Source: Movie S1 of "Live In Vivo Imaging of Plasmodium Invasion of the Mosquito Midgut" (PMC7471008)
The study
The authors mount whole, live, blood-fed Anopheles gambiae females (head, wings and legs removed) and image the midgut through the cuticle by confocal microscopy, to follow Plasmodium berghei ookinetes (the motile parasite stage) and the response of the gut cells.

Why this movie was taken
It is one of a set following single ookinetes, used to describe how they move and where they go relative to the gut wall. Red is P. berghei expressing mCherry; green is the midgut epithelium, labelled by feeding the mosquito the live-cell dye CFDA-SE. Top panel: XY view. Bottom panel: XZ view (side-on, showing depth). The side of the XZ view facing the gut lumen is not labelled. Imaging of this kind began about 22 h after the infected blood meal, at about 22°C, with z-stacks of roughly 60 µm in 1 µm steps, one every 30 s. The printed clock runs from 0 to 1 h. Scale bar 5 µm.

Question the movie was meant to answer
How does a single ookinete move over time, and how does its position change relative to the midgut epithelium?

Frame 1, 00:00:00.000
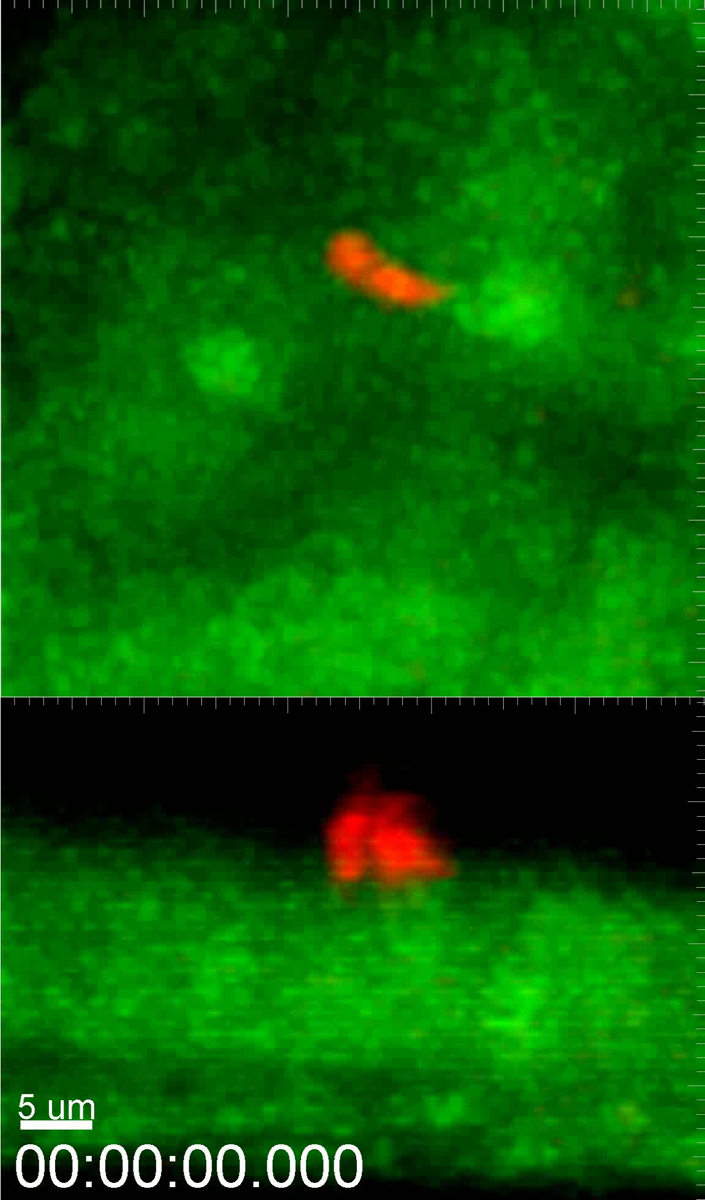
The mosquito midgut is a single layer of epithelial cells between the blood meal in the lumen and the body cavity. About a day after an infected meal, *Plasmodium berghei* ookinetes must leave the blood, cross this layer and stop beneath the basal lamina, where each can become an oocyst. From other work, ookinetes move by gliding: an actin-myosin motor under the parasite's membrane pulls on secreted adhesins gripping the substrate. Invaded gut cells are typically damaged and extruded. The movie asks how one parasite moves and whether its depth in the wall changes.

Here a single mCherry-expressing ookinete, a gently curved cell about 9 µm long with one end tapered, lies at one face of the CFDA-SE-labelled epithelium. In side view its lower part overlaps the labelled cytoplasm while the rest projects beyond it, so it is touching or partly embedded in the surface, not deep inside the layer. Its apparent height is probably exaggerated by axial blur. The lumen side is unmarked, but in the same study's side views laid out this way, ookinetes that never leave the lumen sit in the unlabelled space on this side, and invaded cells bulge toward it. This is therefore most likely the luminal face, with the parasite about to enter. The paler gap midway along its body may be an organelle that excludes mCherry, or a slight constriction. The epithelium looks continuous around it, with no obvious cell being extruded. One frame cannot show whether the ookinete is gliding.

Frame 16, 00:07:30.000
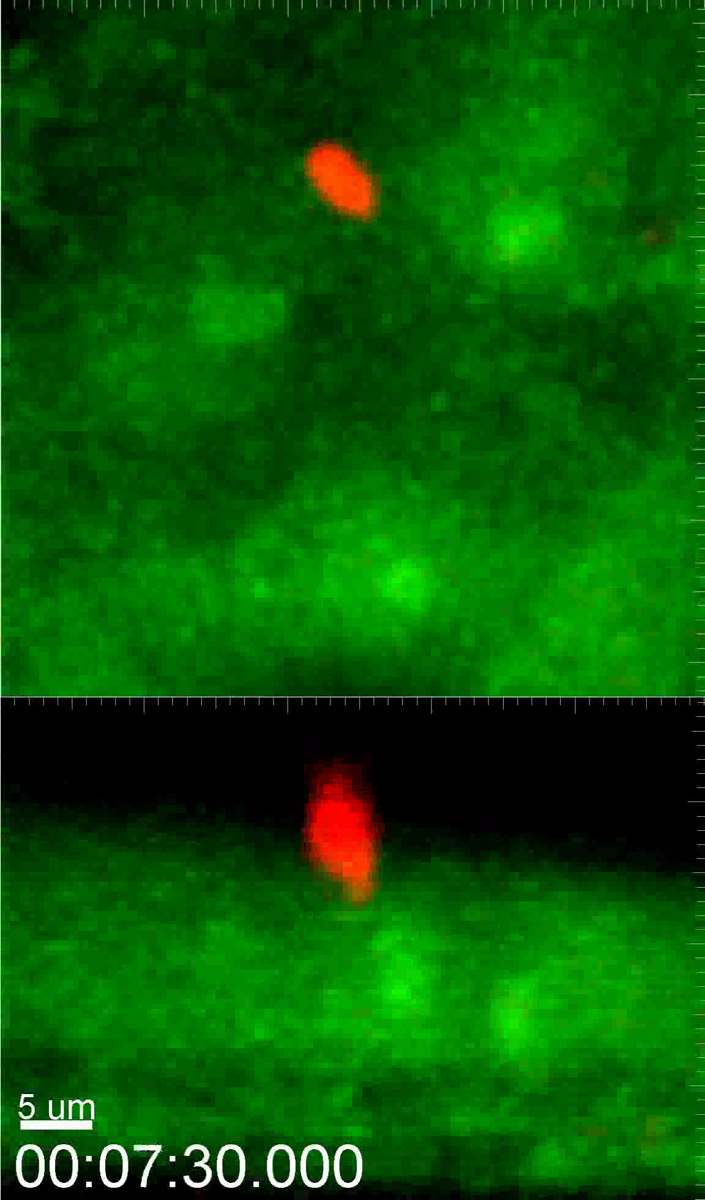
The ookinete has probably swung from lying along the epithelial surface to standing steeply against it, rather than gliding far across it. Most of its apparent travel is shared by the bright CFDA-SE patches nearby, so the gut wall itself shifted about 4-5 µm. Relative to those patches, the blunt end moved only about 2 µm, while the tapered end drew in toward it, mainly between about 2 and 6 min. As the footprint shortened from about 9 to 6 µm, the side view became narrower and taller, with a lower tip now overlapping the epithelium slightly more deeply. That argues for tilting rather than true shrinkage.

Probably the gliding motor pulled the body around a small attachment, with the tapered end trailing. The pale gap disappeared as the blunt part thickened and the tail thinned, so squeezing through a narrow opening is also possible. Most of the parasite remains outside the labelled layer, on what is most likely the lumen side, so it has not yet invaded.

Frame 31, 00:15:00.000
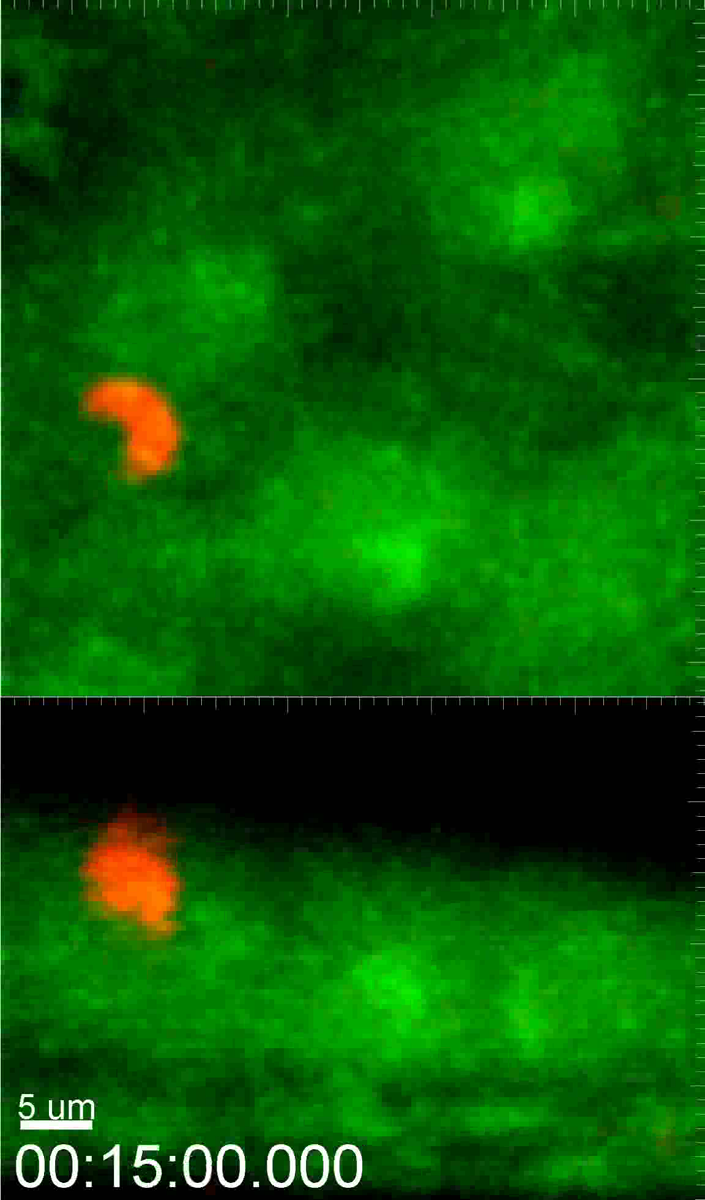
The ookinete has now entered the labelled layer in a short, very fast burst, then come back. From 9:00 its lower end dipped in. At 10:00 it stood almost upright, stretched from the luminal face through most of the layer, and at 10:30 the whole body lay straight along the deep side of the bright CFDA-SE band, its tip about 16 µm below the face. By 11:00 it was about 25 µm away laterally. Nearby patches shifted only about 2 µm overall, so this is the parasite's own motility, about 17-23 µm/min across four successive intervals, probably on its actin-myosin motor. Ookinetes elsewhere average about 5-10 µm/min (PMC4286792), so this is a sprint. The earlier steep tilt now looks like preparation for entry.

It did not stay deep. By 11:30-12:00 it had climbed back to the luminal face and curled into a C. From then to 15:00 the open side of the C turned through about a quarter to half a turn in each 30 s while the body hardly travelled, so it is circling. Stationary rotation is a described ookinete behaviour (PMC4286792). Perhaps it met a barrier or is probing for a route. If the side view is a projection, a sloping wall could mimic some depth change. No cell is visibly extruded.

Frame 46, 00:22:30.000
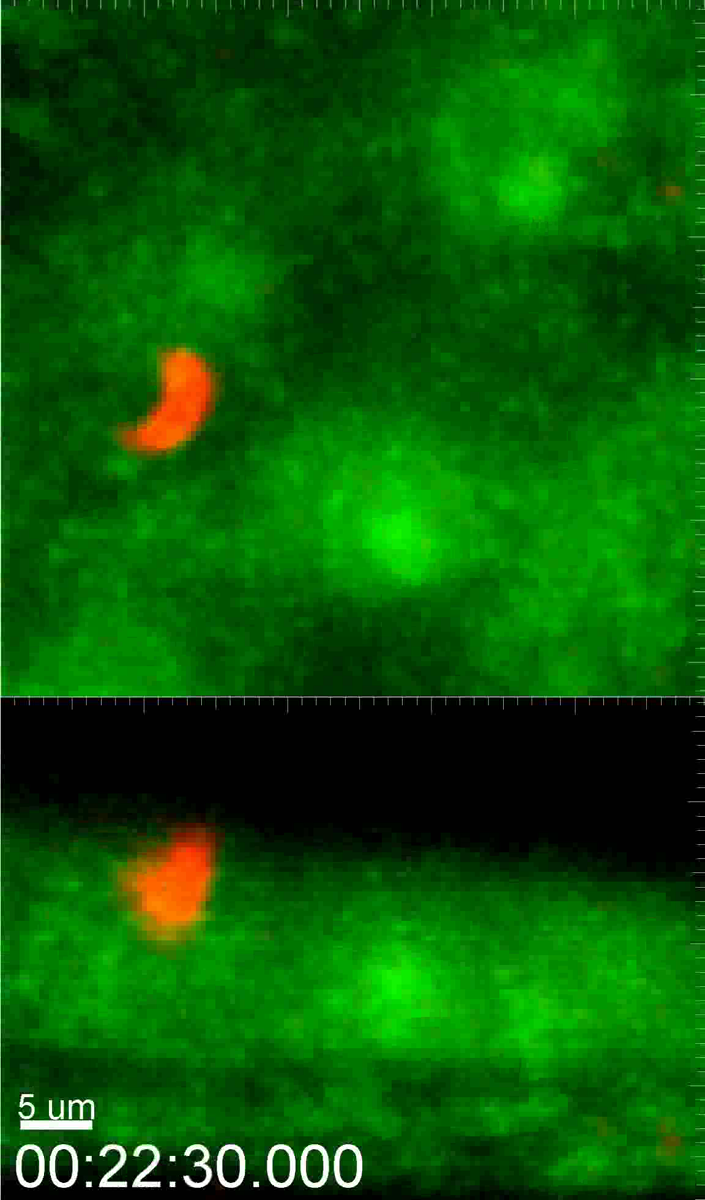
The ookinete is spending its motility on circling in place rather than travelling through the wall. Its curved body advances around a small circle of about 2.5 µm radius, and the open side of the C points about 90° further round at every 30 s sample, always in the same sense: counterclockwise as viewed in the top panel. That makes nearly four turns between 15:00 and 22:30, about one every 2 min. The regular step settles the sense fairly well, although a much faster run the other way would look the same at this sampling. This strengthens the earlier evidence for stationary rotation.

A crescent-shaped cell with an active gliding motor naturally follows a curved path. In gel, ookinetes trace helices of similar radius and period (PMC4286792), and on soft substrates they mostly circle, moving straighter on stiff ones (PMC8033522). Here the circle brings no net advance, so it could reflect a soft or confining surface, or a search for a route. A final stopping place beneath the basal lamina is unlikely, because the parasite is most likely at the luminal face, with its centre only about 2-4 µm below it. It has shifted only about 2 µm relative to nearby CFDA-SE patches. Its changing tilt brings no lasting depth gain, and no epithelial cell is visibly extruded.

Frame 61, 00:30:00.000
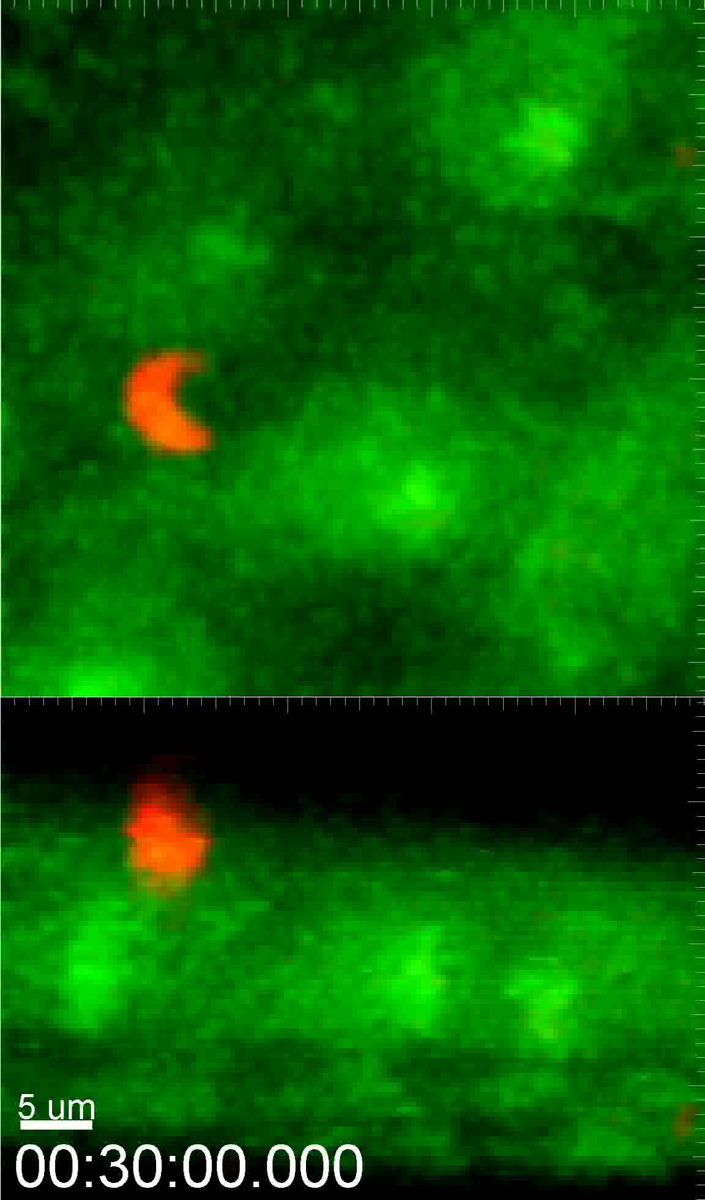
The ookinete first kept circling, then made a brief second excursion into depth and returned to near-surface turning. Until about 24 min it went on turning in the same sense. Between 24 and 26 min its C opened out and tipped upright: its footprint shrank while its side-view extent reached about 11 µm, one end pointing deeper into the labelled cytoplasm, about 9-10 µm below the face, and the other staying at the face. By 27:30 it had arched back against the face, one end still pointing more steeply inward than the other. Tilting explains this better than a change in cell size. Probably the gliding motor carried it off its flat circular path, and it failed to gain purchase or met resistance.

From 27:30 to 30:00 the crescent kept its curve and slid around its own arc much more slowly, about 60° in all, in the same sense as before. It ends slightly nearer the face, partly at the edge of the CFDA-SE layer, even allowing for the wall's own shift of a few µm. Repeated return to this face, most likely the luminal one, suggests that the parasite has not yet found or forced a way through. The brighter patch beside it in side view drifted into the field with the wall rather than marking an epithelial response, and no cell is visibly extruded.

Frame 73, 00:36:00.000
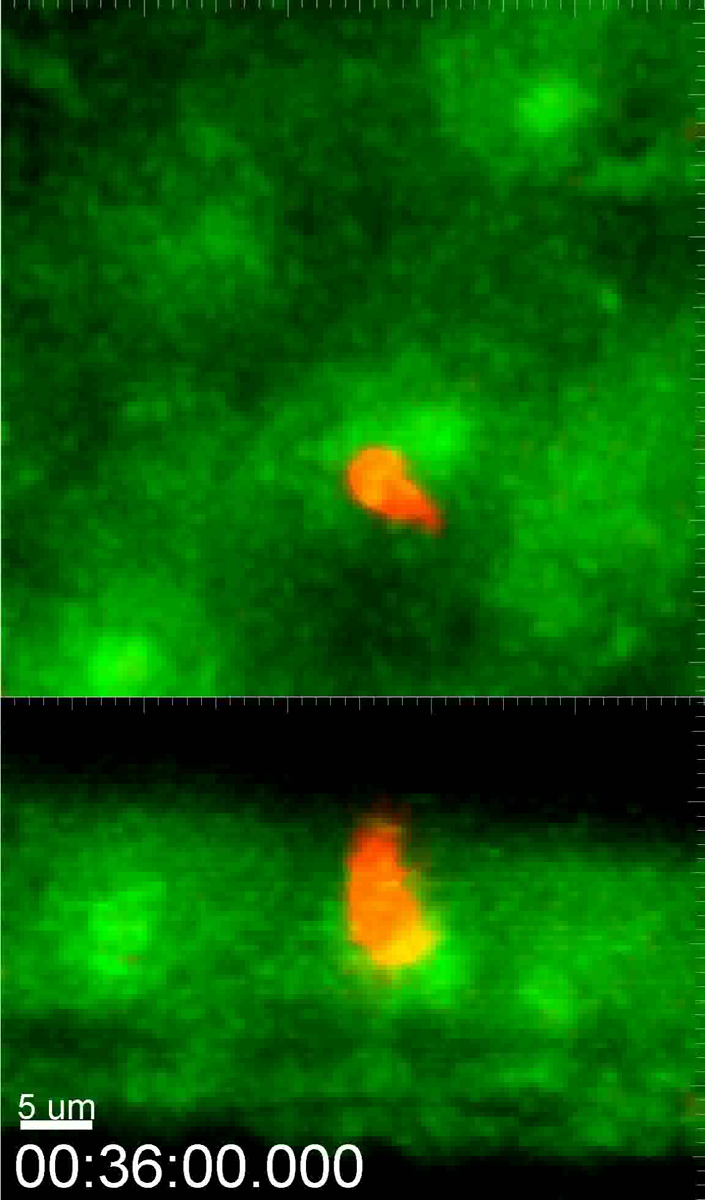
The ookinete has broken out of its near-surface circling and made a second fast burst through the labelled layer. Until 33 min its crescent only turned slowly, as before. By 34 min it had straightened into a rod about 11 µm long, still at the face. At 34:30 it stood upright, and at 35:00 it lay obliquely inside the layer, its leading tip about 16 µm below the face at the deep edge of the bright CFDA-SE band. It then ran about 11 µm sideways at that depth in 30 s, before turning back at 36:00 to stand nearly upright with one end near the original face. Speeds were roughly 12-23 µm/min, like the first burst, while most patches shifted about 2 µm overall, so this is active motility.

Probably the gliding motor regained traction once the body uncurled; the body was also straight during the first burst. The escape shows that circling did not mark a final stopping place. Turning back again could mean resistance at the base of the layer, or repeated searching. At 35:00-36:00 the dye shows a dark gap where the parasite lies, and the adjacent bright patch is briefly drawn out beside it, so it is probably pushing cytoplasm aside. No cell is visibly extruded.

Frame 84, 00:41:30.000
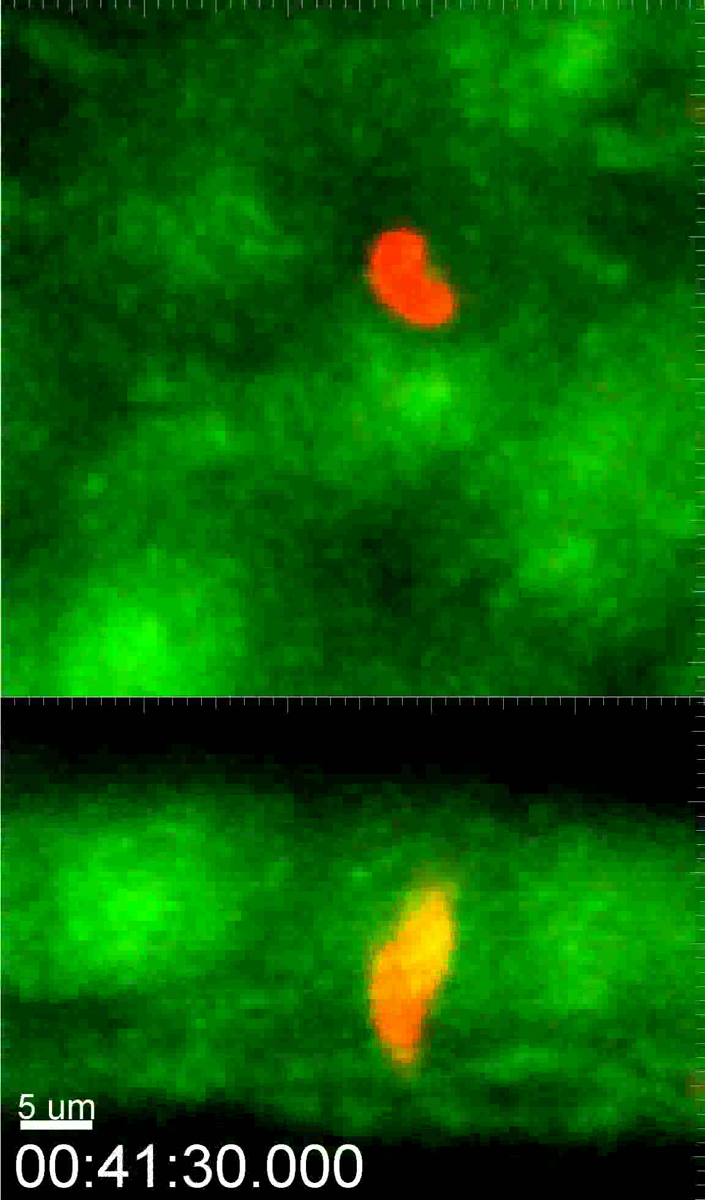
The ookinete has now left the face it kept returning to and is going deeper, its deepest and most convincing advance through the wall so far. From 36 to 38 min it looped beside the adjacent bright CFDA-SE patch, its concave side at times turned toward it, twice arching against the luminal face with both ends pointing inward (36:30 and 38:00) and dipping deeper in between. At 38:30 it stood upright through the layer, and by 39:00 its upper end had left the face. It then moved past the patch, at roughly 10 µm/min, and ends about 12 µm away relative to where it was at 36 min, so this is mostly its own gliding.

From 40:30 it slowed and stood steeply, its deeper tip about 2 µm beyond the bright band in the dimmer, streaked zone. By 41:30 its upper end lay about 5 µm and its tip about 18 µm below the face. The advance runs away from what is most likely the lumen, so the streaked zone is probably the basal part of the wall, perhaps with muscle, though nothing labels it. Earlier retreats look more like failed attempts than a fixed preference. Probably it found an easier path around the patch, perhaps near a cell border, though borders are unmarked. The patch persists without visible extrusion.

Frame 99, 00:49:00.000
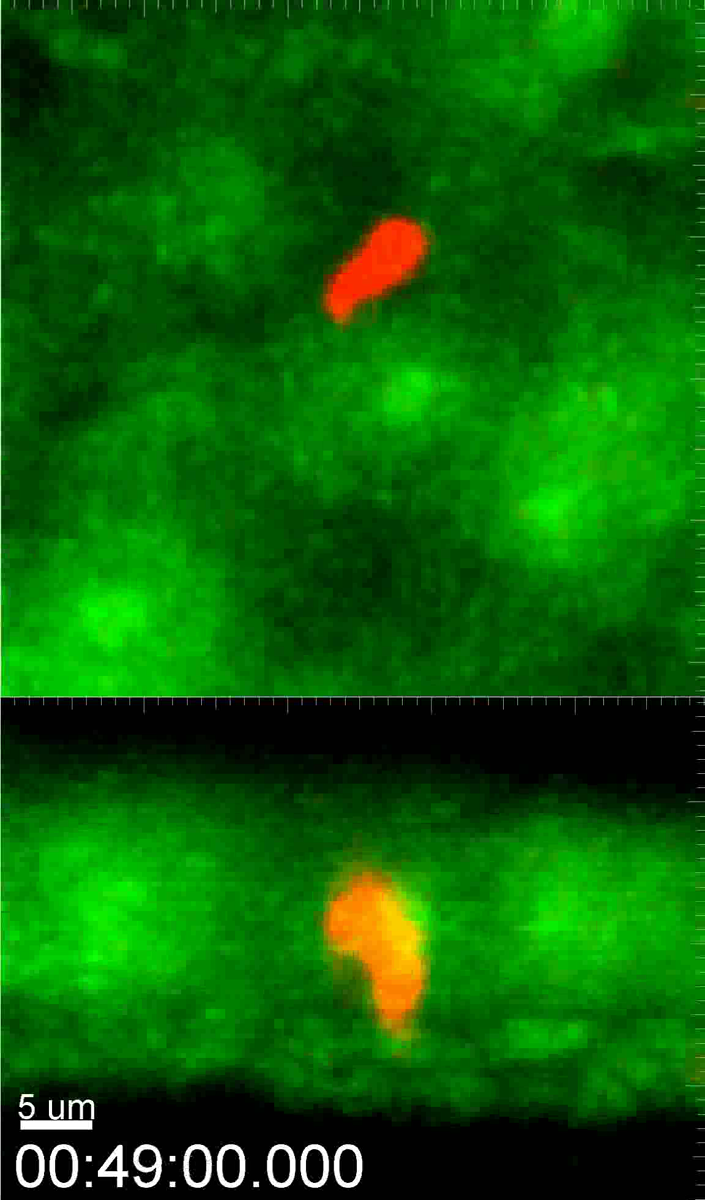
The ookinete has stalled low in the wall and is slowly swinging about its deeper end, so the advance that began near 38:30 has not continued. Matching the two views, the deeper end stays within 1-2 µm of its place, while the shallower end sweeps about 80° around it from 41:30 to 49:00. This is far slower than the earlier bursts. The deep tip stays about 2 µm into the streaked zone, roughly 4-5 µm short of the deep edge of the CFDA-SE signal. Its slight apparent rise is shared by that edge, so it is wall movement rather than retreat.

By 48-49 min the curve opens out as the shallower end leans over. Probably the deep end is held by adhesion or a tight passage while the motor still turns the body. If the streaked zone is basal, as its position away from the likely lumen suggests, the tip may have reached the base of the epithelium, where the basal lamina could stop it. Uncurling preceded the 34 min burst, so this could be a prelude to moving again, but no such move is visible yet. Nearby epithelium shows no extrusion.

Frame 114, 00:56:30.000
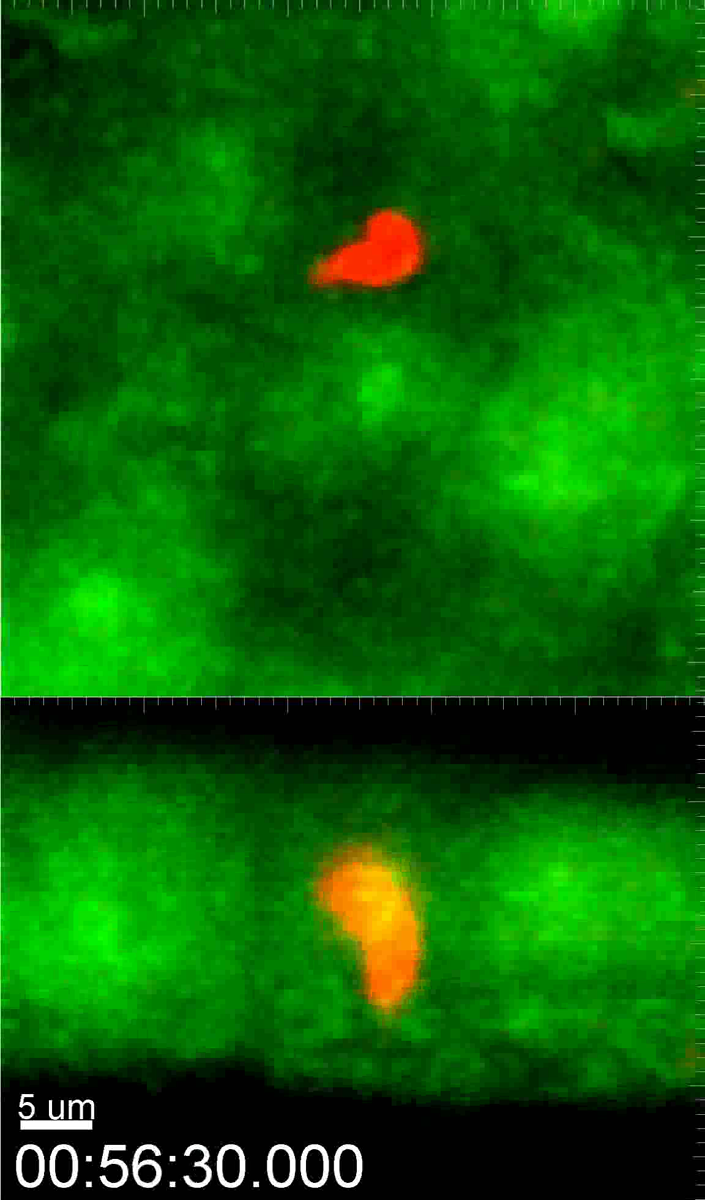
The ookinete is still held low in the wall. It keeps pivoting about its deeper end, but more slowly: relative to that end, its shallower end swings only about 25-30° in 7.5 min, against roughly 80° in the interval before. The body stands slightly more upright by 53-54 min, then leans over and curves again by 56:30. The opening of the curve noted at 48-49 min was therefore not a prelude to a burst.

The deep tip gains no depth and still lies about 5 µm short of the deep edge of the CFDA-SE signal. Most of its apparent rise of 1-2 µm is shared with the wall, and any remaining retreat is within axial blur. The gliding motor is probably still working weakly against a firm hold on the deep end, whether adhesion, a tight passage or a barrier such as the basal lamina. Early arrest on the way to becoming an oocyst is also possible, but the parasite has not rounded up as a transforming ookinete would. No epithelial cell is visibly extruded.

